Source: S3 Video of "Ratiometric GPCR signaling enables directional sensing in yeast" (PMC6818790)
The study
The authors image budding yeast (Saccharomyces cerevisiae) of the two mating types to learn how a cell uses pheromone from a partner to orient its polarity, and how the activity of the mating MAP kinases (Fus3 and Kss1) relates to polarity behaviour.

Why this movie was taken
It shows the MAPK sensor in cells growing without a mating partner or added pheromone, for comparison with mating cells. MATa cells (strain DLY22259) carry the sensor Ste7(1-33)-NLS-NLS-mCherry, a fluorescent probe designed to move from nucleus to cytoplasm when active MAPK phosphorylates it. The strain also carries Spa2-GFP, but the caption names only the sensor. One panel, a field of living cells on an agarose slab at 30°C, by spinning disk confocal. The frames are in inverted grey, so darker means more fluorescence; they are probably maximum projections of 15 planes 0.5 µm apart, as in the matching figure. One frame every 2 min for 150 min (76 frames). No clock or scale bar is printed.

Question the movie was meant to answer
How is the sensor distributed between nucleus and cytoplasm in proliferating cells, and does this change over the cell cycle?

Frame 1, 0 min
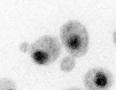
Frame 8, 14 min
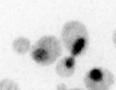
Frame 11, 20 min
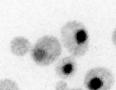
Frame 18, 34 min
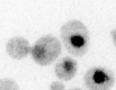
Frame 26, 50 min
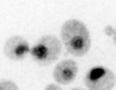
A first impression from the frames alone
The order of bud emergence and sensor loss is opposite in two mothers and repeats in each mother's next cycle. Seen: the left mother has a small bud at 0 min while her nucleus is still strongly filled, and she loses sensor over the next 30 min as the bud grows. In her next cycle the bud is visible by about 90-92 min with the nucleus still strong, and the main loss comes at about 96-114 min. The anaphase at 146-150 min confirms that this bud is hers. The upper-right mother does the reverse twice: loss at about 36-48 min with a bud seen by about 60 min, then loss at 112-114 min with a presumed bud at 132-134 min. Known: Start and G1 CDK come before bud emergence in every cell. Inference: one Start-linked CDK event acting on the probe should not change order between cells. There may be two separate inputs, for example an early one that is strong in one mother (basal MAPK or G1 CDK) and a later S/M CDK one shared by both. Limits are two cells and faint small buds that could be hidden above or below a mother.

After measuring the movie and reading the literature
Both mothers lose nuclear sensor in two steps
Two yeast mothers that seemed to lose a nuclear kinase probe in opposite order relative to budding showed the same order in the one complete cycle measurable in each: a sharp loss after division, then a bud, then a second loss, a two-stage curve the source paper already plots.

The probe is nuclear when unphosphorylated and leaves the nucleus when kinases act near its import signal. The first reader proposed that one mother buds before losing nuclear probe and her neighbour after, each repeating her own order. Two direct tests cannot be run here: independent bud dating by Spa2-GFP or z-planes, and any kinase manipulation. What can be measured says the order is the same.

In both complete mother cycles (2 of 2), the nucleus fills at anaphase, loses probe sharply, buds, and loses probe again. The left mother steps down at 71.9 and 104.6 min, with a bud at 90-92; the upper-right mother at 40.4 and 67.8, with a bud at about 56-60. In each, bootstrap intervals put the two steps on opposite sides of the bud, and no one-step null of 60 matched the two-step gain. The reader had compared the second loss in one cell with the first in the other. The left mother's 'strong' nucleus at 0 min is near her intermediate plateau, so her earlier drop lies before the movie.

Some measurements do not help. In the upper-right mother's next cycle the first loss again precedes a presumed bud, making 3 of 3 for that part, but her second loss is not resolved before the movie ends. The left daughter shows two steps by pixel variation, but not convincingly by nuclear ratio (p 0.17), and is already declining as her unconfirmed bud appears. The upper-right daughter has no assigned bud. The left plateau rises slightly before its bud. Post-mitotic nuclei are clipped, so first-step sizes are lower bounds, and a difference in step size between mothers remains possible. I therefore claim the order for two mothers, not for the strain.

The two-stage curve is already in print. S1A shows CV falling after cytokinesis, pausing, then falling again to about 75-80% of the cycle, without bud alignment. By eye, Fig 3A uses these very two mothers; its panels match every sixth movie frame, 12 min at the stated interval, but are labelled every 8 min, so minutes here are conditional while order is not.

The cause is untested. The authors suspect CDK and say they did not test it. A later loss fits rising Cdk1 activity toward its consensus. The first could be Start, relaxation after mitotic exit, or basal MAPK, known to affect this sensor. One daughter drops before her mother, which sits poorly with Start alone, but that is one pair. The argument for two inputs from opposite order falls; what is left new is minor bud-timing detail.

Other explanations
1. True opposite order in the two mothers. For: the eye-catching loss is post-bud in one and pre-bud in the other. Against: both losses occur in both (2 of 2 complete cycles), bootstrap intervals lie on opposite sides of the bud. About 4%.
2. Only the relative size of the steps differs. For: the pre-bud step is about 51% of the peak-to-trough fall in the left and 72% in the upper right (a check means). Against: clipped peaks, one cycle each; cell variation is linked to probe expression in S1B. About 30%, unremarkable.
3. Hidden or wrongly assigned buds. For: small buds are faint and one leaves view at 122 min; the upper-right's cycle 3 bud is unconfirmed. Against: in both complete cycles a nucleus later enters or approaches that bud, and the lags agree. For the upper-right cycle 2, the bud would have to have been hidden for about 18 min to reverse the order. Under 10%.
4. Segmentation, bleaching or display artefact. For: clipped peaks, intensity falling about 25-28%. Against: N/C and CV agree in both complete cycles, as do five ROI definitions, and steps fall at different absolute times. Under 5%.
5. First loss is Start itself. For: about 18 min before visible bud. Against: the upper-right's daughter drops at 29.9 min, before her mother at 40.4, although daughters normally pass Start later (established knowledge). One pair; cannot tell.

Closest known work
NEAREST: PMC6818790 (opened), the source: same cells in Fig 3A, two-stage CV curve in S1A. Left as new: only the bud position between the two stages in 2 complete mother cycles, a small annotation.
PMC4521377 (passages opened): original sensor; basal MAPK lowers nuclear enrichment, and pheromone response depends on Whi5/Yox1 stage. Differs: passages read do not follow unstimulated cells through budding.
PMC3115021 (passages opened): Cdk1 activity toward the consensus motif rises through Cln2-Clb5-Clb3-Clb2. Differs: biochemistry, not this probe.
PMC5337980 (passages opened): same sensor with Kss1 under pheromone.
PMC8177710 (searched inside, no match).

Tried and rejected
Checked frame duplication, background drift, intensity loss and clipping (1, 5, 15); five ROI definitions (15); bud-site discs and stretched strips (9); block-bootstrap step times and resampled one-step nulls, 60 each (34). Counting the left daughter as a full third example was dropped: N/C does not separate two steps from one (p 0.17). Upper-right cycle 3 was dropped from the two-step count. Upper-right daughter not scored for order: no bud assigned. Gain-boosted view (16) turned faint buds white. S4 cannot test bud order. Searches (12-14, 19-21, 27) found no paper timing this probe against budding.

